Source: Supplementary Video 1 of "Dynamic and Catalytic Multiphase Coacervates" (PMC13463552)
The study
The authors build cell-free droplets (coacervates) from oppositely charged polymers that separate into several coexisting liquid phases, and test how pH affects their organisation and their ability to catalyse a reaction. No living cells are present.

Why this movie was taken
Droplets were made by mixing three polymer pairs: DEAE-dextran/CM-dextran, polylysine/polyaspartate and polyhistidine/polyaspartate. Only the positively charged polymers are labelled: DEAE-dextran with FITC (green), polylysine with rhodamine (red), polyhistidine with Alexa Fluor 633 (blue). FITC itself fluoresces more strongly at higher pH. Unlabelled urease (0.2 mg/mL) is in the mixture; 5 mM urea, added at the edge of the sample, starts ammonia production, taking the bulk pH from about 4.7 to about 6. Confocal microscopy on a PEGylated glass coverslip, single merged panel, one image every 2 min for 60 min, clock printed. White arrows are the authors' marks. Scale bar 10 µm.

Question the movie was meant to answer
Does the arrangement of the labelled polymers and droplets change while the enzyme alters the pH, and if so how and when?

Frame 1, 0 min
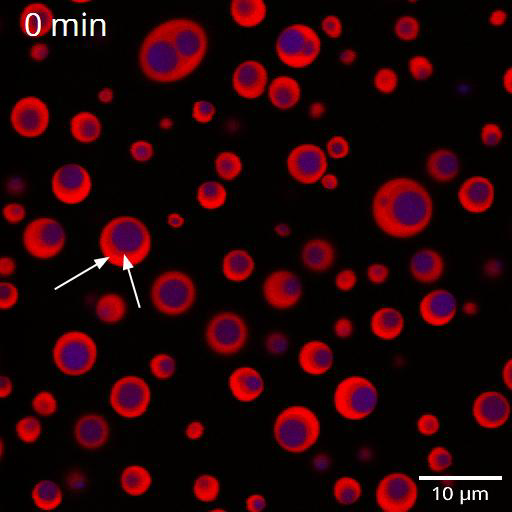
These are cell-free droplets held together by attraction between oppositely charged polymers, and within them different polymer pairs demix into separate liquid phases. Urease, unlabelled and so unlocated here, will hydrolyse urea to ammonia, which takes up protons and raises the pH. Polyhistidine should be the most sensitive component: its imidazole side chains, with a pKa near 6, are largely charged at pH 4.7 but lose charge toward pH 6, whereas polylysine stays positive. The experiment asks whether the enzyme's own product can thereby reorganise the droplets.

At 0 min most of the larger droplets show a polylysine-rich body around a rounded, often off-centre core enriched in polyhistidine. The polylysine is itself uneven, brightest in crescents on the thick side, so a second, outer polylysine-rich phase is probably already present but too thin to resolve in most droplets. That fits a companion movie of the same mixture, in which CM-dextran starts in an outer polylysine-rich rim. The core keeps some polylysine signal, so the separation is partial. The arrows point to the bright crescent and the core side of one droplet. Smooth, round outlines suggest liquids shaped by interfacial tension; one elongated droplet with two cores has probably fused recently. DEAE-dextran shows no clear signal anywhere, but FITC is dim at this pH, so it could be present yet undetected.

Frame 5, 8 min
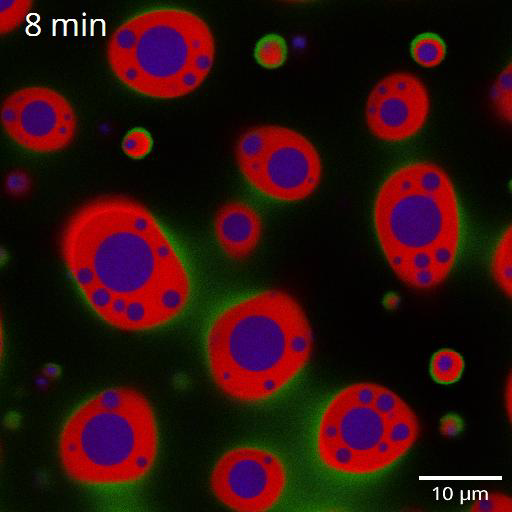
The droplets first coalesced, then reorganised internally. Fusion cut the droplets in view from about 80 to about 30 by 4 min, several of the survivors holding two or more cores; by 6 min these had mostly merged into one rounded polyhistidine-rich core, so both phases still flow. At 2-4 min two polylysine-rich layers are plain, a brighter outer one around a dimmer inner one, making three phases with the core. The outer layer then shrinks to crescents by 6 min and remains in only a few droplets at 8 min, so that phase is dissolving, probably as polylysine redistributes while polyaspartate gains charge.

Small polyhistidine-rich satellites, scarce at 4 min, appeared by 6 min and multiplied by 8 min without obvious fusion of large droplets. This suggests polyhistidine is demixing from the polylysine phase as its charge falls, though small captured cores could contribute.

DEAE-dextran became faintly detectable at droplet edges at 6 min and now lies around and between large droplets and as shells on small ones. Rising pH brightens FITC, so this may partly unmask dextran already there. In a companion movie with labelled CM-dextran, the outer layer loses polylysine while keeping CM-dextran, so the former bright layer is probably giving way to the dextran phase.

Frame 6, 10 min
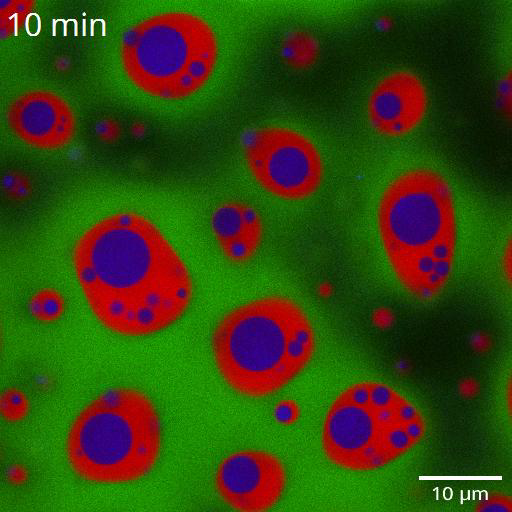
The DEAE-dextran phase has joined into a broad, nearly continuous liquid that now encloses most of the large droplets, where at 8 min it formed only halos and thin shells. Rising pH must brighten FITC, but brightening alone would not fill previously dark gaps while leaving others dark, so dextran-rich liquid has probably spread, coalesced or thickened into the imaged plane. Its blurred margins fit a sloping layer, perhaps wetting the coverslip. Newly condensed dextran could contribute. The shelled small droplets are no longer seen; shell-less ones lie both inside and outside this phase.

The polylysine and polyhistidine phases stay distinct and largely exclude dextran. Polyhistidine cores have moved off-centre, several nearly reaching the droplet edge, and some satellites now sit at that edge. The last bright outer polylysine crescents are gone and the large droplets have narrowed by about 5%, while their main cores keep their size. A simple focus shift would be expected to change the cores too, so the droplets have more likely lost outer polylysine-rich material to their surroundings as the dextran phase replaced it.

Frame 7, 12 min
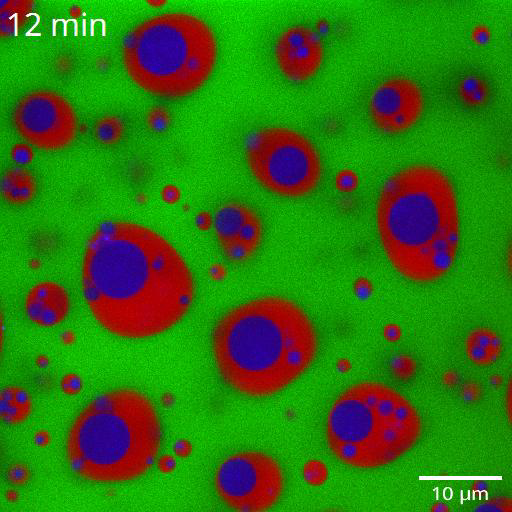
The DEAE-dextran phase has closed over the remaining gaps, so the imaged plane is now one continuous dextran-rich liquid holding polylysine droplets, which in turn hold polyhistidine-rich cores. The gaps filled within 2 min while the large droplets barely moved, which fits a wetting layer that merged and thickened past the focal plane. The further gain in FITC signal is partly its pH response, so it cannot be read as more dextran alone.

Many small polylysine droplets with polyhistidine inclusions now sit in this phase where few were seen before. They were probably captured from the dilute solution as the dextran liquid merged or settled, though new condensation is possible.

Inside several large droplets the satellites are fewer while the main cores persist, suggesting that satellites are fusing or leaving the plane faster than new ones form. Polyhistidine signal in the cores has risen by about a tenth since 10 min at nearly constant core size, which suggests a denser polyhistidine phase, although a label response to pH is possible. Polylysine has dimmed in the large droplets and the new small ones are no brighter, so bleaching or loss of polymer could each contribute.

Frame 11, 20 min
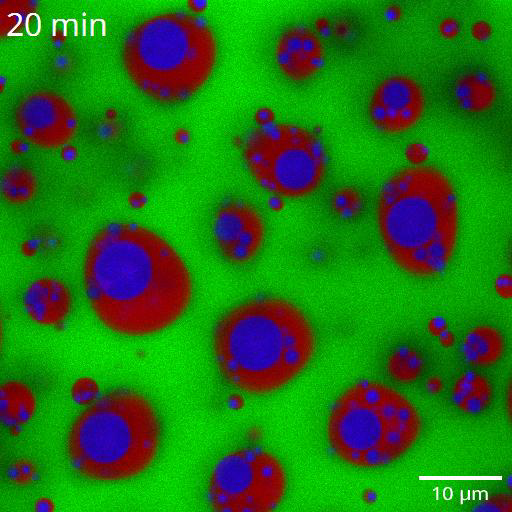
The droplet architecture is now holding while its polyhistidine phase becomes brighter and more finely divided. Core polyhistidine signal has gained roughly a quarter since 12 min although polylysine faded, so polyhistidine is probably still concentrating as it loses charge; a pH response of its label cannot be excluded. Several large polylysine droplets have gained satellites, reversing the loss I inferred at 12 min. In the upper-central droplet, many satellites appeared along the edge between 16 and 18 min as a neighbouring small droplet with inclusions vanished. Fusion of small droplets probably delivered some satellites, although further demixing could contribute.

Polyhistidine bodies now merge slowly. In the droplet just below, three seem to touch from 14 to 20 min yet stay separate, whereas most early cores merged within minutes. A more viscous polyhistidine phase or weaker interfacial tension could explain this, though they may be separated in depth.

The DEAE-dextran phase brightened mainly by 14 min, then showed no sustained rise, so pH change may have slowed, but uncalibrated FITC cannot prove it. Polylysine has dimmed similarly in small and large droplets, favouring bleaching over redistribution.

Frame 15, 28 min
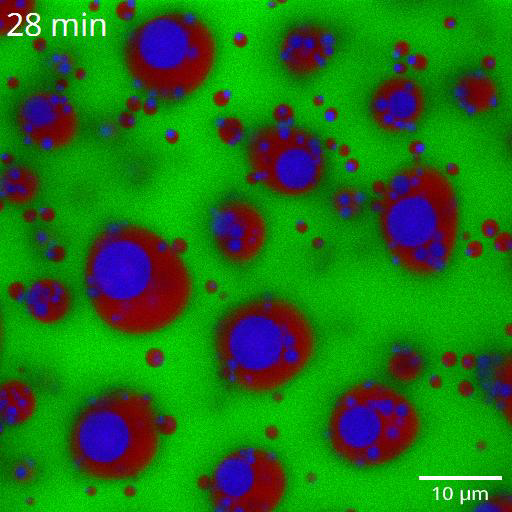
The three nested phases hold their arrangement, while the dextran-rich liquid fills with small droplets, about 1.5-2 µm across, that roughly double in number between 20 and 28 min, with most of the increase already present at 22 min. Each is usually a polylysine body with a polyhistidine lobe at or near its rim. Such off-centre lobes suggest partial wetting, with the polyhistidine phase touching dextran as well as polylysine. Settling from above is a likely source, since they arrive already two-phase, but new condensation remains possible. They shift too far in 2 min to track reliably, so the dextran phase is still fluid, while large droplets barely move.

Fusion does deliver satellites: by 22 min two small neighbours had joined a larger droplet at the field edge, which then showed many polyhistidine inclusions. Polyhistidine can still merge, since a cluster in the large lower-right droplet became one bigger body by about 24-26 min.

Polylysine keeps fading, probably through bleaching, and DEAE-dextran slips only a few per cent, so the FITC gives no evidence of a continuing pH rise. Polyhistidine cores instead brighten by a further tenth, so that phase may still be densifying after the visible rearrangement.

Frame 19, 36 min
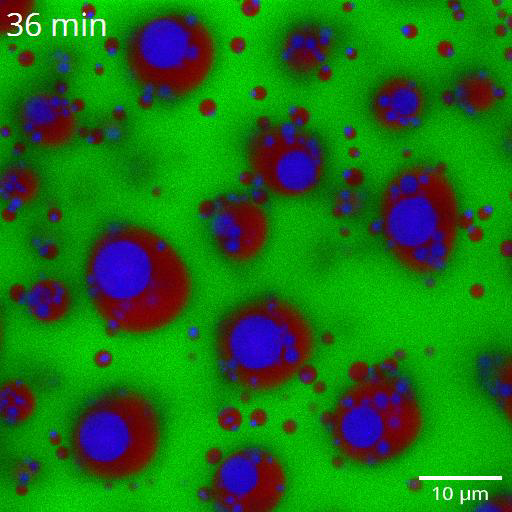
The large droplets are still fusing, but the merged interior relaxes incompletely. Between 32 and 34 min the polylysine droplet just above the large lower-right one disappeared as a separate body. The larger droplet then bulged toward it and gained polyhistidine satellites at that edge, so the two most likely fused, though this single plane does not show the joining neck. Its main core stayed about the same size and had not absorbed the new satellites by 36 min. The touching satellites in the large right-hand droplet also remain distinct. Both cases support slow polyhistidine coalescence; the first also shows fusion supplying satellites without any need for fresh demixing.

Small two-phase droplets remain mobile, and more now gather around the large ones. They cluster over the fusion site without all merging, perhaps because a thin dextran film must drain first, or because some lie at another depth.

Elsewhere the nested order is unchanged, and DEAE-dextran shows no clear rise, so nothing here indicates a further pH-driven rearrangement.

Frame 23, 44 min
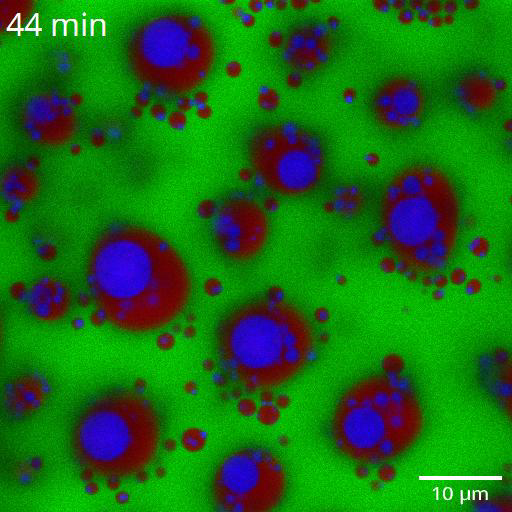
The small two-phase droplets are now being gathered rather than made. Their number levels off after about 40 min, and between 38 and 44 min they collect beside several large droplets, repeatedly on the same side of each, while the large droplets stay nearly fixed. Attraction alone would not favour one side, so a shared drift is probably pushing them around these obstacles or sheltering them there. A slow flow, a sloping phase boundary or a chemical gradient from the urea at the sample edge could each drive it, but the cause is not resolved.

Gathering does not lead quickly to fusion: most droplets in these groups stay distinct, and the hosts keep similar cores and satellites. Over the 32-34 min fusion site the cluster has thinned to one polylysine droplet, which stays in place from about 40 min above two polyhistidine bodies lodged at the host's edge. Some of the cluster may therefore have merged or handed over polyhistidine, but this last droplet still resists fusion after several minutes of apparent contact.

The nested order persists and DEAE-dextran shows no clear rise, so this looks like transport, not another pH-driven rearrangement.

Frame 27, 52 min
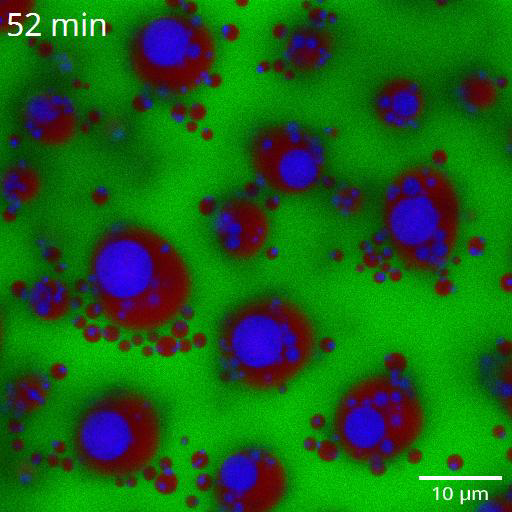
The small two-phase droplets are being carried by a shared drift, with the large droplets acting as obstacles. A group collected beneath the central droplet at 44 min slides along its lower side, clears it by 48-50 min, crosses the gap and joins the row beneath the large left-hand droplet by 52 min. Its largest member covers about 1.4 µm/min while beside the host and about 2.3-2.6 µm/min once free. The large droplets therefore slow and deflect the travellers, which favours crowding on the side that meets the drift over the sheltering I suggested at 44 min. What drives the drift remains unknown.

The large droplets barely move, perhaps because they rest on the coverslip. Travelling together and touching hosts produce no clear fusion, so attachment is weak and something still resists coalescence. One exception is the polylysine droplet over the 32-34 min fusion site, which stays pinned there without merging. Main cores and satellites keep their arrangement, and DEAE-dextran does not brighten, so transport continues without visible pH-driven reorganisation.

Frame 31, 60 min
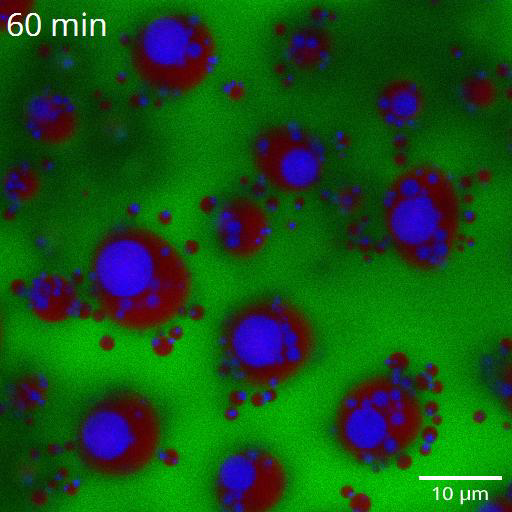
The drift still carries small two-phase droplets past the nearly fixed large ones. The row beneath the large left-hand droplet slides along its underside and largely disperses by 58 min, its largest member moving at about 1.6-2.6 µm/min without stopping, while a new cluster, from beneath the central droplet, reaches the same place by 60 min. Fresh droplets also collect on the drift-facing side of the large lower-right droplet.

Contact can still end in fusion. Between 56 and 58 min a small droplet beside the one left of the large left-hand droplet disappears as that neighbour widens. At 58 min the largest traveller sits beside the same neighbour; by 60 min it is gone and the neighbour has gained more polylysine on that side. Both probably fused, though either may have left the plane. Elsewhere contact is stable, since the polylysine droplet pinned on the lower-right one has still not merged.

DEAE-dextran dims unevenly since 52 min, by a quarter to a third in the upper field but only about 5-15% in the lower, which uniform bleaching cannot explain; the dextran layer may be thinning or shifting there, though local pH could contribute. Polyhistidine cores persist and have stopped brightening, so the major rearrangement remains the early one, by about 12 min.

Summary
Oppositely charged polymers condense into coexisting liquids, arranged by charge and interfacial tension. Urease-made ammonia should raise pH and strip charge from polyhistidine well before polylysine, while polyaspartate gains charge.

At 0 min, polylysine-rich droplets enclose polyhistidine-rich cores that still share some polylysine, and DEAE-dextran is undetected. A second, brighter polylysine layer outside the first is plain by 2-4 min and probably present from the start. Droplets coalesce by about 4 min and most cores merge by 6 min. The outer polylysine layer then shrinks and is gone by 10 min, and polyhistidine satellites multiply by 8 min, probably through demixing, although captured cores could contribute. DEAE-dextran appears at 6 min, encloses most large droplets by 10 min and is continuous across the imaged plane by 12 min, giving polyhistidine within polylysine within dextran.

That order then persists while polyhistidine cores keep brightening, most strongly up to about 28 min. Small two-phase droplets accumulate from 22 min, probably by settling, and occasionally fuse with larger ones; larger droplets also still fuse, as at 32-34 min. By 44 min a shared drift gathers them beside nearly fixed large droplets. It carries them onward through 60 min, slowed by the large droplets, while main cores persist and touching satellites merge slowly.

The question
Yes, the arrangement changes, mainly early. Frames at 0, 4-8, 10 and 12 min show core-in-droplet structures coalescing, losing an outer polylysine layer, gaining polyhistidine satellites and becoming enclosed by continuous dextran-rich liquid. Frames at 28, 44 and 60 min show the same nesting, with later accumulation, drift and sporadic fusion.

The movie answers the "how and when" of visible organisation clearly, but the pH question only partly. It shows no local pH, enzyme location or urea-free control. FITC brightening mixes pH with dextran amount, so dextran may have existed undetected at 0 min. Settling, wetting and disturbance from urea addition could contribute, and a single plane cannot separate them. Companion movies strengthen the pH reading: with labelled CM-dextran the outer polylysine-rich layer gives way to a dextran phase as pH rises, and when glucose oxidase lowers pH the dextran phase fades and the outer polylysine layer emerges.

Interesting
1. Polyhistidine coalescence slows. Early cores merge within minutes, but later touching bodies often stay distinct, and core signal roughly doubles between 6 and 60 min with little change in core size. Core signal also rises in the companion pH-increase movie and falls for part of the pH-decrease one. Charge loss may make this phase denser and more viscous, unless the label itself responds to pH. Moderately sure of slowing, unsure of cause. Test with photobleaching recovery and z-stacks at fixed pH values.

2. Small droplets shift from mostly internal, often eccentric polyhistidine cores at 0 min toward rim lobes by 28 min. Polyhistidine may now partly wet dextran, exposing two polymer environments at one surface. Fairly sure for small droplets, though they may be a different population. Test by measuring three-dimensional contact angles while stepping pH without enzyme.

3. Drifting droplets crowd against large ones, often without fusing; one stays pinned to a host for about 20 min. Flow or a urea, ammonia or pH gradient could move them, while a dextran film or surface charge resists fusion. Confident of drift, unsure of its driver. Test with inert tracers, urea from the opposite side and inactivated urease.

